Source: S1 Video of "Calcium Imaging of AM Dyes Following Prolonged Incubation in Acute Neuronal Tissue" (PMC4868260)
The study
The authors load acute rodent brain slices and wholemount retinae with calcium AM dyes, keep them in a controlled recovery chamber (the Braincubator, 16°C), and compare calcium signals imaged less than 4 h and more than 24 h after dissection.

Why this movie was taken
It is the less-than-4-h retina example. The paper's retinae come from rd/rd mice, which lose their photoreceptors, and are treated with papain to remove the inner limiting membrane before dye loading; imaging is of the ganglion cell layer. The dye is probably Fura-2 AM (340/380 nm ratio, shown as change relative to baseline), as in the matching figure, but this is not stated for the movie. In the paper's colour scale, blue is low and red is high calcium; the movie appears to use a similar scale. Single panel. A printed label, "30 mM KCl", refers to the depolarising stimulus. Paper-wide acquisition was 0.3-3 Hz for 5-7 min at about 22°C; this movie's frame interval and scale are not given.

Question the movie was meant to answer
What do calcium signals in individual retinal cells do over the recording, including around the KCl application?

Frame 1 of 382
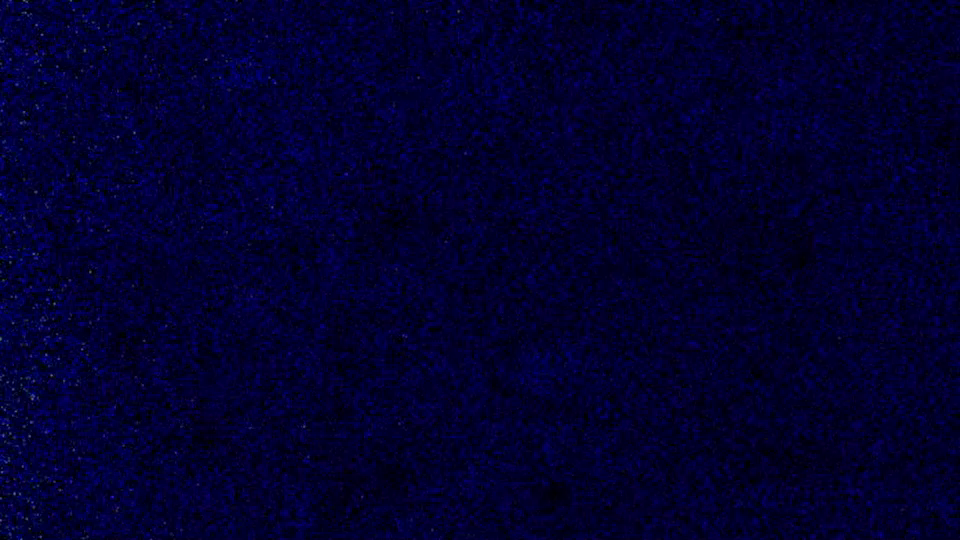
The ganglion cell layer of this wholemount retina is being compared with itself here, so this frame can't show whether its cells are at rest. The signal is probably a Fura-2 ratio shown as change from baseline, and the opening frame is probably part of that baseline, which makes the even field largely built in. A cell already firing would look like its surroundings. The blank field therefore doesn't mean cells are missing, unloaded or silent, and it doesn't give absolute calcium. The scattered bright pixels at one edge are smaller than any soma and are probably ratio noise where dye signal is weak.

This layer normally holds retinal ganglion cells, whose axons form the optic nerve, and displaced amacrine cells, which can make up about 60% of its cells in mammals (PMC3885580), with astrocytes and Müller endfeet around them. In rd/rd mice the photoreceptors are lost, but these inner neurons survive; papain has removed the inner limiting membrane so the AM dye can reach them. Resting neurons hold cytosolic calcium near 100 nM using plasma membrane pumps, exchangers and ER uptake.

The experiment will test whether they can still respond. Raising external potassium to 30 mM should shift its equilibrium potential to roughly −40 mV, depolarising neurons and opening voltage-gated calcium channels. Healthy neurons should show a rise and then recover; glia, with few such channels, should respond less directly. Any activity before KCl would be spontaneous, and rd retinas are known for it.

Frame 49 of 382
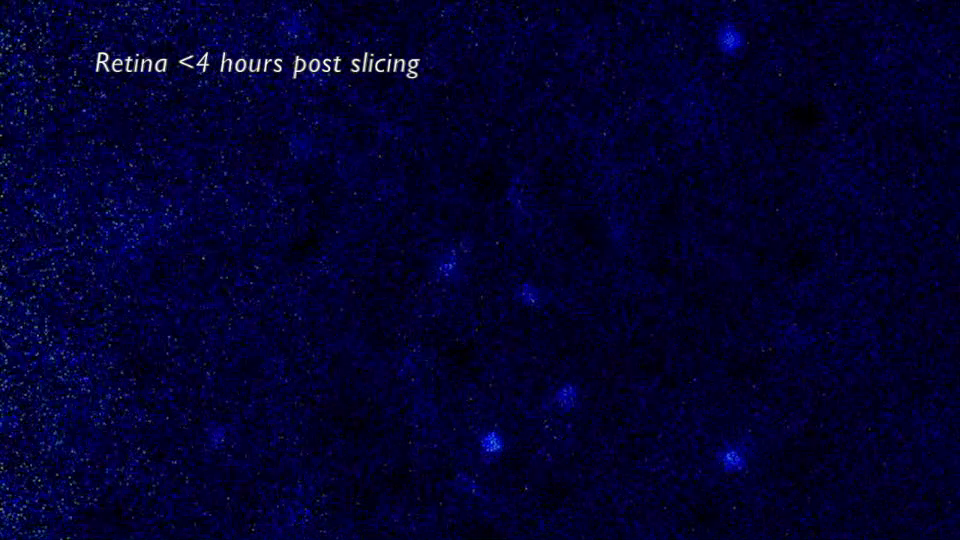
Individual cells in the ganglion cell layer are now raising their calcium independently, before any KCl label appears, so this activity is probably spontaneous. Frames 1–9 average out to almost no cell structure, which suggests that they set the baseline; the first visible rises therefore don't mark when activity began. One lower soma steps up between 13 and 15 and then stays raised in every frame to 49, a sustained rise rather than a series of transients. Other cells brighten and fade at different times, and an upper soma at the opposite edge of the field joins from about 41. Only about five to nine somata are clearly raised at any moment, most neighbours stay quiet and all rises sit low on the scale. That patchiness argues against a potassium wave or whole-field drift, which should affect neighbours together.

The likely source is spike bursts opening voltage-gated calcium channels, with pumps and exchangers then clearing the calcium. In other rd retinas, coupled AII amacrine and bipolar cells drive ganglion cells rhythmically without light; whether that happens here can't be told, nor can ganglion cells be separated from displaced amacrine cells. A few soma-sized patches fall below baseline, perhaps cells that were active when the baseline was taken.

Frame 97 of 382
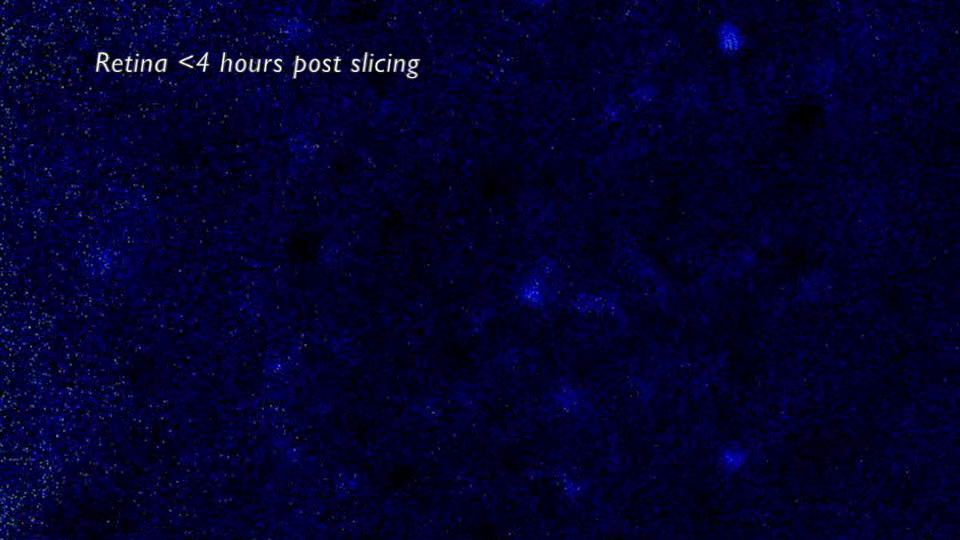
Cells in the ganglion cell layer keep signalling asynchronously before any KCl label, and two patterns now separate. Some neurons load and clear calcium repeatedly: the upper soma active at frame 49 fades by frame 73, is raised again at 81 and stays raised through 97, while another flares at 57, is near baseline at 81 and returns at 89. A central cell near baseline at 57 is active again at 97, beside a fainter elongated patch that may be a neighbour or process. These recoveries show that calcium clearance works in these cells.

One lower soma instead stays raised in every sampled frame, perhaps from tonic firing, bursts too close together for calcium to fall between them, or impaired clearance after dissection and papain.

In other rd retinas, ganglion cells oscillate at several hertz, too fast for imaging at 3 Hz or less, so each rise here probably reports a bout of firing, not one cycle. Nothing spreads across the layer, which argues against a retinal wave.

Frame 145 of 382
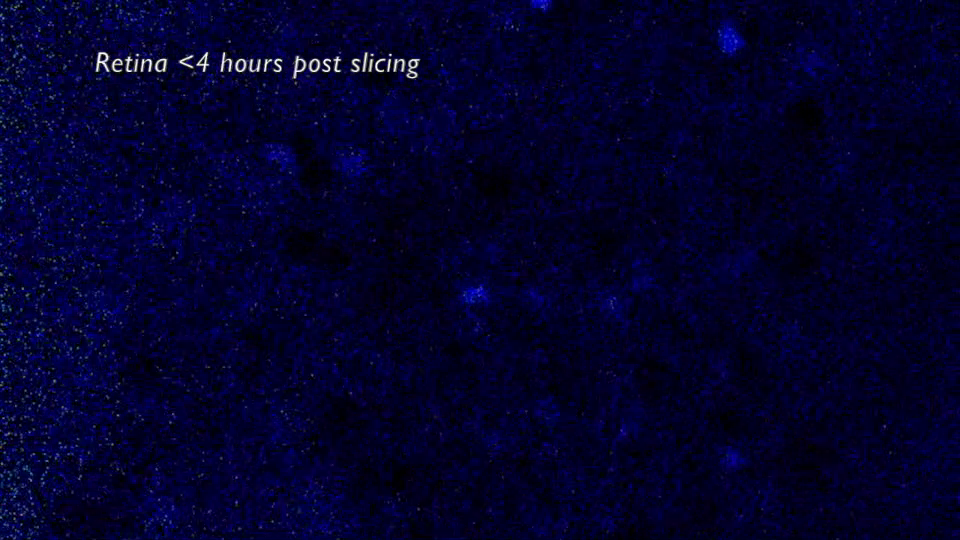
Activity in the ganglion cell layer is still spontaneous, with no KCl label yet, and several upper neighbours happen to be raised together for a time. One upper soma is raised by frame 105, peaks at 129 while neighbours are also up, and is low again by 145, when two neighbours remain raised. The overlap doesn't show coupling: over the recording so far, these cells' bouts are no better correlated than chance, and across the layer near pairs fire together no more than distant ones. In rd1 retinas ganglion cells do share a rhythm near 10 Hz (PMC3904909), but imaging this slow would miss it.

At the centre, the cell active at 97 holds its calcium up until about 120 and clears it by 126, just as a cell two to three soma widths away rises; that second cell stays up to 145. This looks like two neurons active in turn, though one handover doesn't show that one triggers the other.

The persistently raised lower soma sinks gradually, to little more than half its level at 105. Waning tonic firing would do this, but so would slow clearance of one large load. The upper soma at the opposite edge of the field also dips around 129 and recovers.

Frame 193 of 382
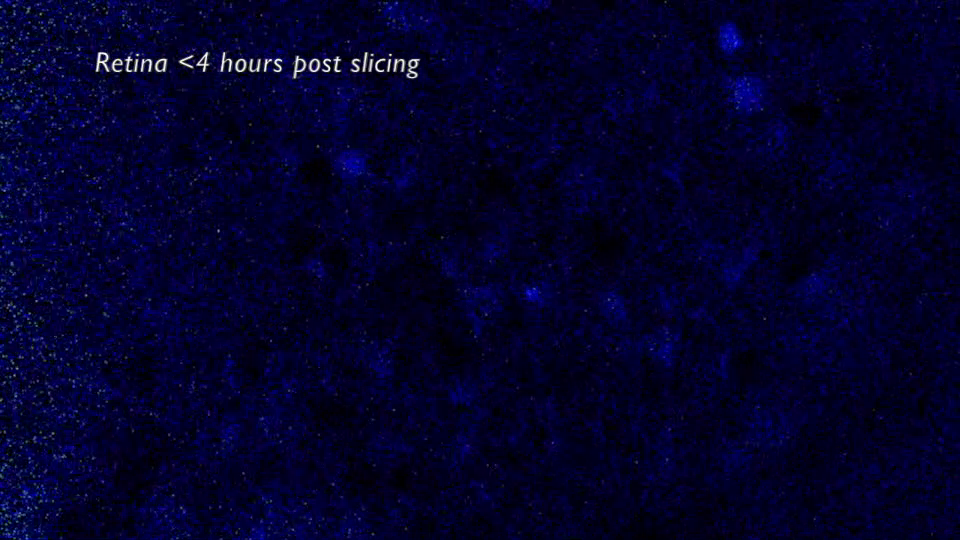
The ganglion cell layer is still firing spontaneously and asynchronously, with no KCl label yet, and activity keeps passing to different cells. The long-raised lower soma, already slowly sinking, drops from about 185 and is close to baseline by 193. It can therefore clear its calcium, but a sustained rise that fades this gradually fits waning tonic firing and slow clearance equally well.

At the centre, the soma active at 145 holds its calcium through 161, then falls as its neighbour peaks at 165–169. At 177 the neighbour is near baseline and the first cell keeps less than half its rise; by 193 only the neighbour has clearly risen again. Their overlap and later shared lull argue against strict alternation, so independent bursting is as plausible as coupling. A cell below them rises at 169, dips, rises higher at 181–189 and is falling by 193, suggesting separate firing bouts.

The earlier group of raised upper neighbours has thinned to one steadily raised soma. Near the persistently active upper soma, a broader cell rises from 177 to 193 in two steps with a dip at 185, so it too fires in bouts. Its diameter is roughly half as large again as the small active somata, which may suggest a ganglion cell, but the dye cannot confirm that.

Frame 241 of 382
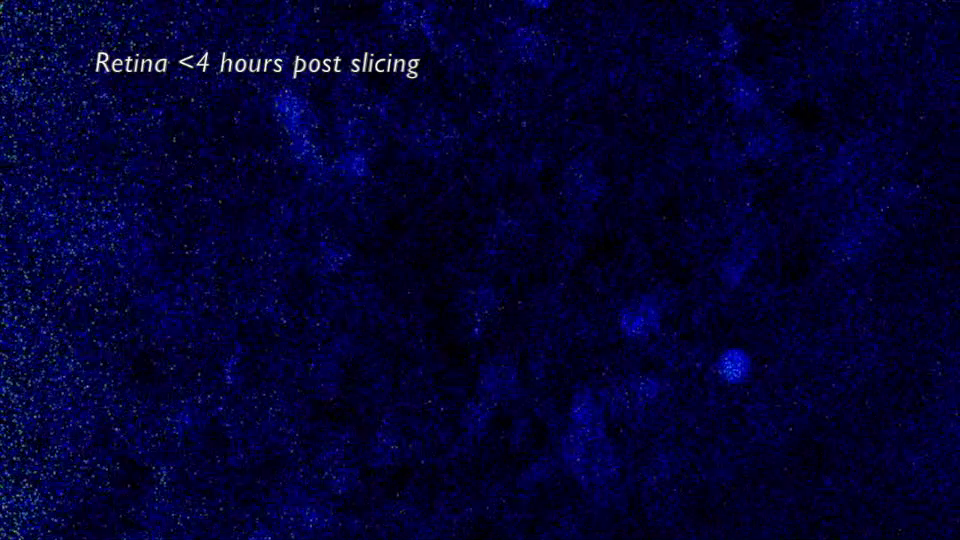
The ganglion cell layer is moving from brief single-cell bouts toward a slow rise shared by several cells, still with no KCl label. Early on, the central neighbour raised at 193 is back near baseline by 201, and single cells elsewhere flare at 201 and 209 and have largely recovered eight frames later. The broader upper cell dips at 201, returns by 209 and weakens unevenly toward 241, and another upper cell flares near 235 and falls back, so bouts continue.

From about 225 a cell right of centre climbs, and a round soma below it, only weakly raised before, ramps up from about 230 in nearly every new image to 241. That steep but continuous climb looks less like one spike burst than like maintained calcium entry under growing depolarisation. Two elongated patches, larger than most active somata, build more gradually; they could be adjoining neurons, a ganglion cell with its proximal dendrite, or glia releasing stored calcium.

The field's typical level also starts to creep up from about 233. Potassium reaching the tissue before its label is the simplest cause of a shared, one-way rise. Clustered spontaneous drive remains possible, and most cells are still low.

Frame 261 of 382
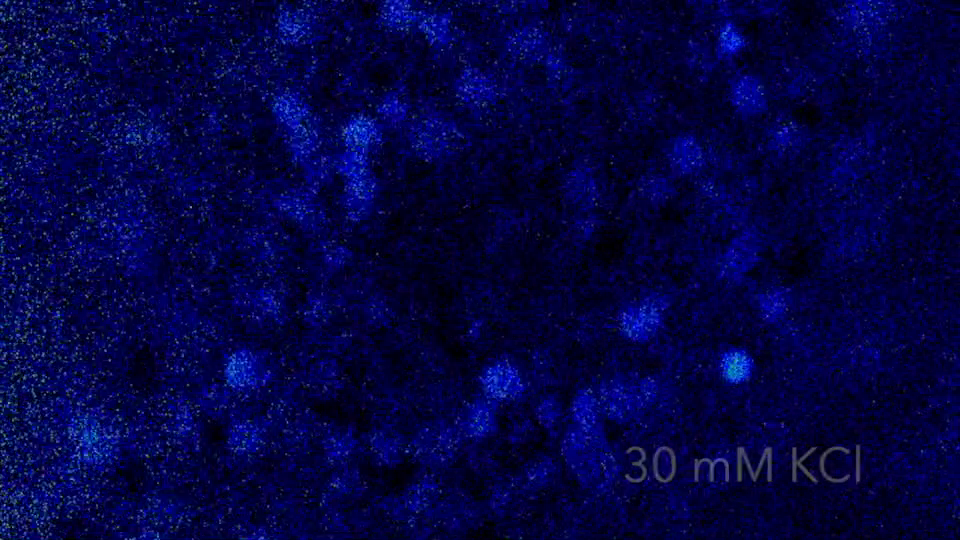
The ganglion cell layer is shifting from scattered bouts to broad recruitment, as expected if extracellular potassium is climbing. Somata on both sides of the field join from frame 244, and the average rise of the responding cells more than doubles between 241 and 261, as the KCl label is only beginning to appear. Recruitment that leads the label suggests that the label marks the potassium loosely, although a spontaneous network burst is still possible.

The cells don't rise alike. The round soma that ramped up earlier keeps climbing to the highest level so far, suggesting sustained calcium entry. The top cell of an upper column, a small soma beside it and a lower soma on the far side all sink around 252–255 and rebound by 256–258, while most recruited cells show no such dip. Dips like these suggest partial depolarisation that brings neurons to threshold, so they fire in bouts, rather than the sustained depolarisation expected at full 30 mM; their near-coincidence could be a shared pause in synaptic drive or chance. The large lower elongated patch roughly doubles its rise but stays faint, which would fit a weakly excitable cell or glia. Most responses remain low on the scale, and no clear front crosses the layer.

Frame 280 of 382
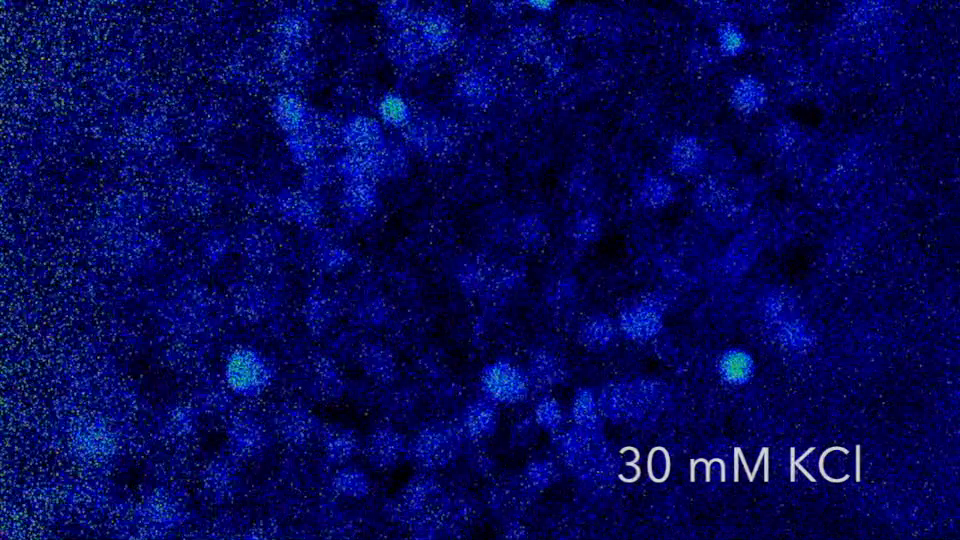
The ganglion cell layer is now responding collectively, as expected when rising potassium depolarises many neurons and opens voltage-gated calcium channels. The KCl label strengthens over this interval, the average rise of the responding cells nearly doubles, and faint rises appear even among the previously quiet central cells.

Individual cells enter this response differently. A small upper soma falls back after partial rises, at about 264 and again near 270, then jumps from 273 and keeps climbing to 280, as if it has passed from intermittent firing to sustained calcium entry. Several neighbours rise with it at 274, but some weaken by 280, so potassium-driven transmitter release could be adding a brief shared burst. The lower far-side soma climbs in steps, at 265 and 273, yet still falls back at 264 and 280, so its entry stays uneven. The round soma keeps rising. Bouts thus seem to give way to maintained depolarisation in some cells, but not clearly in all.

The large lower elongated patch gains little more, though small somata around its upper end are raised. Most cells remain low on the scale, perhaps because potassium is still building up or because their channel density or dye loading differs.

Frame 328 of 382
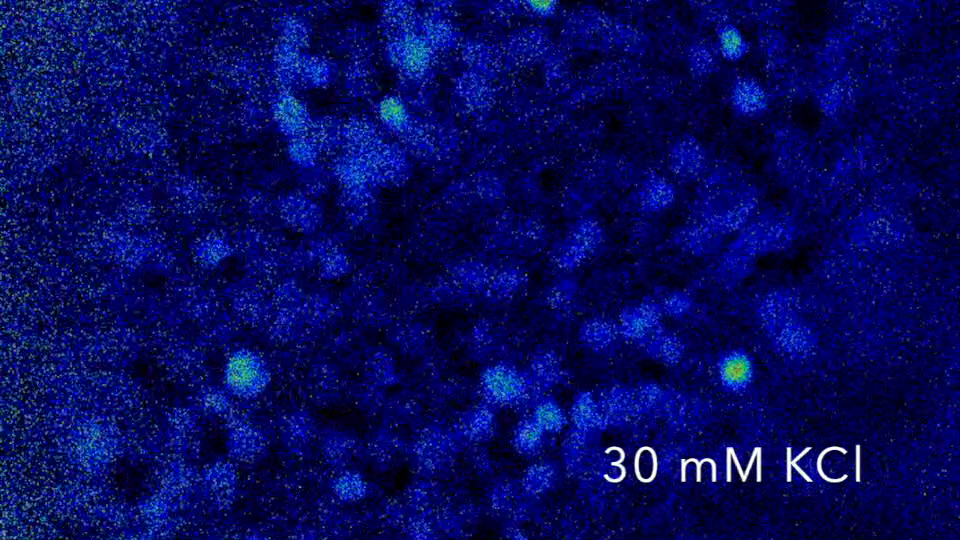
The ganglion cell layer has loaded calcium to a near-plateau, as expected of neurons held depolarised by potassium. About two-thirds of this interval's average gain is complete by about 300, after which the layer creeps upward. Somata raised at 280 mostly stay raised, and the deep dips of the earlier bouts have largely gone. In other neurons, prolonged depolarisation can inactivate sodium channels while slowly inactivating channels, such as L-type, keep admitting calcium; that may apply here. In rat ganglion cells, however, blockers of several calcium channel types each cut the high-potassium signal, and blocking sodium channels cut it by 40% (PMC3885580), so spiking may still contribute.

The round soma reaches its highest level at about 304 and then holds it, so entry and clearance have come into balance there; the large far-side soma also flattens from about 304. Recruitment still continues: a small lower-central soma strengthens until 304, and its immediate neighbour starts only then, climbing steadily through 316 to 328. In an elongated central patch, one end levels by about 300 while the other keeps building, so it may be two neighbouring cells. Different thresholds or slow potassium diffusion through the tissue could explain this staggering.

Parallel streaks among the right-hand somata also rise faintly, perhaps axon bundles or glia. Most cells remain low, and the layer shows no general recovery yet.

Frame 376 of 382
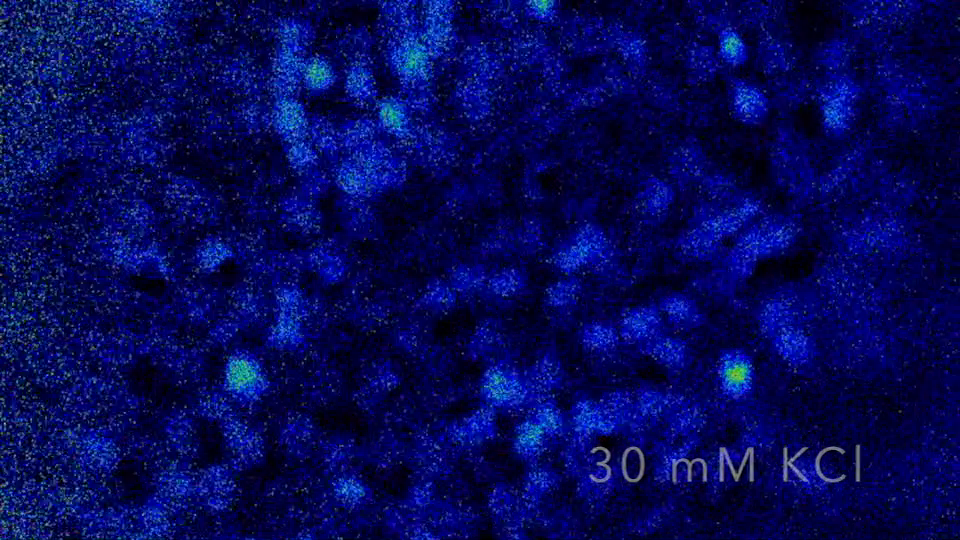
The ganglion cell layer stays on its calcium plateau until about 360 and then starts to sag, so entry and clearance are roughly balanced for most of this interval. The round soma and the large far-side soma hold their levels to about 360. Then the responding cells lose on average about a tenth of their rise by 376, unevenly: two upper somata lose about a fifth, the round soma less than a tenth, and some cells nothing. The upper cell of the small lower-central pair weakens more than its partner. Continuing channel inactivation with pump and exchanger activity could produce this, as could falling potassium.

A few cells still join late: a soma in the upper group climbs steadily from about 325 to 350 and stays raised, one near the far edge builds until about 364, and an elongated cell above the far-side soma builds until about 346. Slow potassium diffusion or differing thresholds remain likely causes.

The whole field slides as one block, by about a quarter of a small soma's width since the label appeared, with almost no spreading between cells. Some paired raised and below-baseline edges may therefore reflect this movement rather than calcium, and local swelling isn't shown.

The KCl label begins to fade at about 354. A label's fade alone doesn't show washout, so full recovery after potassium is still untested.

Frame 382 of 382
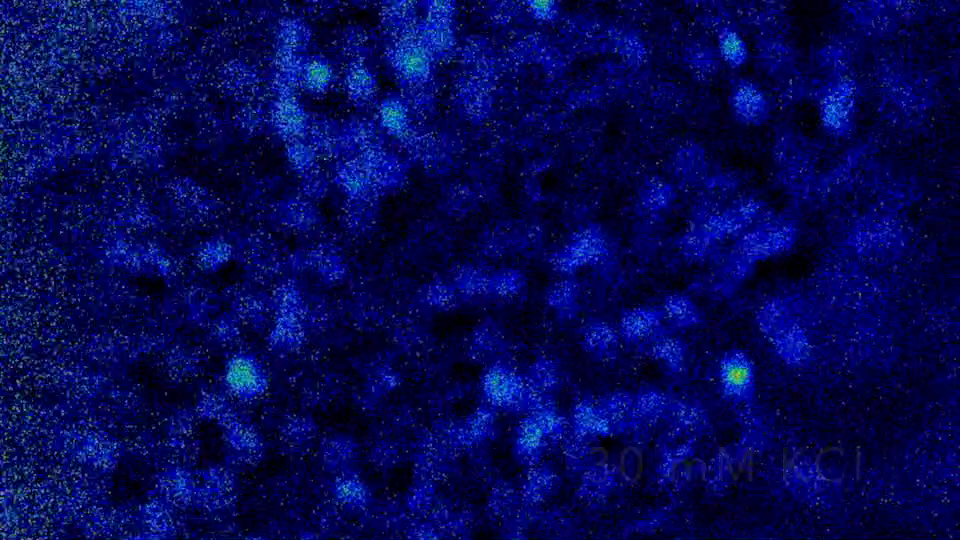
The ganglion cell layer ends the recording still loaded with calcium, though the slight fall that began near 360 continues. The round soma, the large far-side soma and the upper group all stay clearly raised, while the average rise of the responding cells is now about a tenth below its level at 350–360. Some cells have lost a fifth and others almost nothing, so a uniform dimming can't explain all of it, but slow loss of focus could contribute. Entry through channels that have not inactivated is probably still nearly matching extrusion and uptake. The KCl label fades steadily over the last 30 frames and is nearly gone in the final one, as an edited title would, so it says nothing about whether potassium has left the tissue. The held calcium therefore isn't evidence of injury, and the small fall isn't proof of recovery.

Over the whole movie, neurons first fired in separate, mostly reversible bouts, then many rose together from before the KCl label and stayed up, each to its own level. Depolarisation-driven calcium entry therefore appears to work in many cells soon after dissection, and the earlier bouts show that at least some could clear their calcium. Recovery from KCl, and whether the weakly responding cells are glia, less excitable neurons or poorly loaded cells, remain unresolved.

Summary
Ganglion-cell-layer neurons admit calcium through voltage-gated channels when they depolarise, and pumps, exchangers and stores then clear it. The first nine or so frames look even, probably because they set the baseline, so rest isn't shown. From about frame 13 to 220, scattered somata raise calcium asynchronously, about five to twelve at a time and no better correlated than chance. Many recover within tens of frames, so clearance works in those cells; spontaneous spike bursts are the probable source. One lower soma steps up by 15, sinks gradually, and is near baseline by 193. From about 230 a shared, one-way rise builds, led by a round soma that ramps up continuously. Recruitment broadens from 244, before the KCl label appears at about 258, and is collective by 280. Most of the load is in place by about 300; the layer then stays near a plateau, with late recruits to about 364. From about 360 the responding cells lose on average a tenth of their rise, unevenly, yet many remain raised at 382. Every third frame is a repeat, so the clip holds about 255 images; at the paper's 0.3–3 Hz that is 1.4–14 min, too wide to give durations in seconds.

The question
The movie answers the question partly. Before KCl, individual cells show mostly reversible, asynchronous rises, most of them low on the scale (frames 13–220; for example 145). Around the label, many cells rise together and stay up, each to its own level (frames 244–382; compare 241 with 328). This fits potassium-evoked calcium entry, so depolarisation responses appear to survive in many cells soon after dissection. Three things remain open: when potassium reached and left the tissue, since recruitment leads the label by about 25 frames and the label's fade (354–382) simply ends with the clip; whether cells recover after washout, since the late fall is small; and cell identity. The companion >24-h retina movie also shows a collective rise around its KCl label, but one movie each can't measure preservation.

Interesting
Spontaneous activity and the KCl response seem only loosely linked. A central soma active at 145 is weak at 328, whereas the round soma, quiet at 145, becomes the strongest; yet two busy upper somata also respond strongly. Among sites chosen for spontaneous activity the two are unrelated; among KCl responders they are moderately related. Different calcium-channel densities, buffering or cell types could explain this. Confidence is moderate. Trace each soma from raw data, then stain for RBPMS (ganglion cells) and amacrine markers.

Bouts seem to give way to sustained loading in some cells: a small upper soma dips at about 253, 264 and 270, then climbs from 273 without a comparable dip, whereas a far-side soma still dips at 280. Firing may pass into depolarisation block while L-type channels stay open, although in rat ganglion cells sodium-channel block cut the high-potassium signal by 40% (PMC3885580). Confidence is low. Combine patch recording with imaging and add nifedipine, or TTX with synaptic blockers.

The field slides late in KCl by about a quarter of a small soma's width, and some raised cells border below-baseline patches (382). The cells move together with almost no spreading, so movement of the tissue or stage is likelier than local swelling, and it could mislead the ratio. Confidence is moderate. Check the raw 340 and 380 nm images, register them, and repeat with a volume marker.

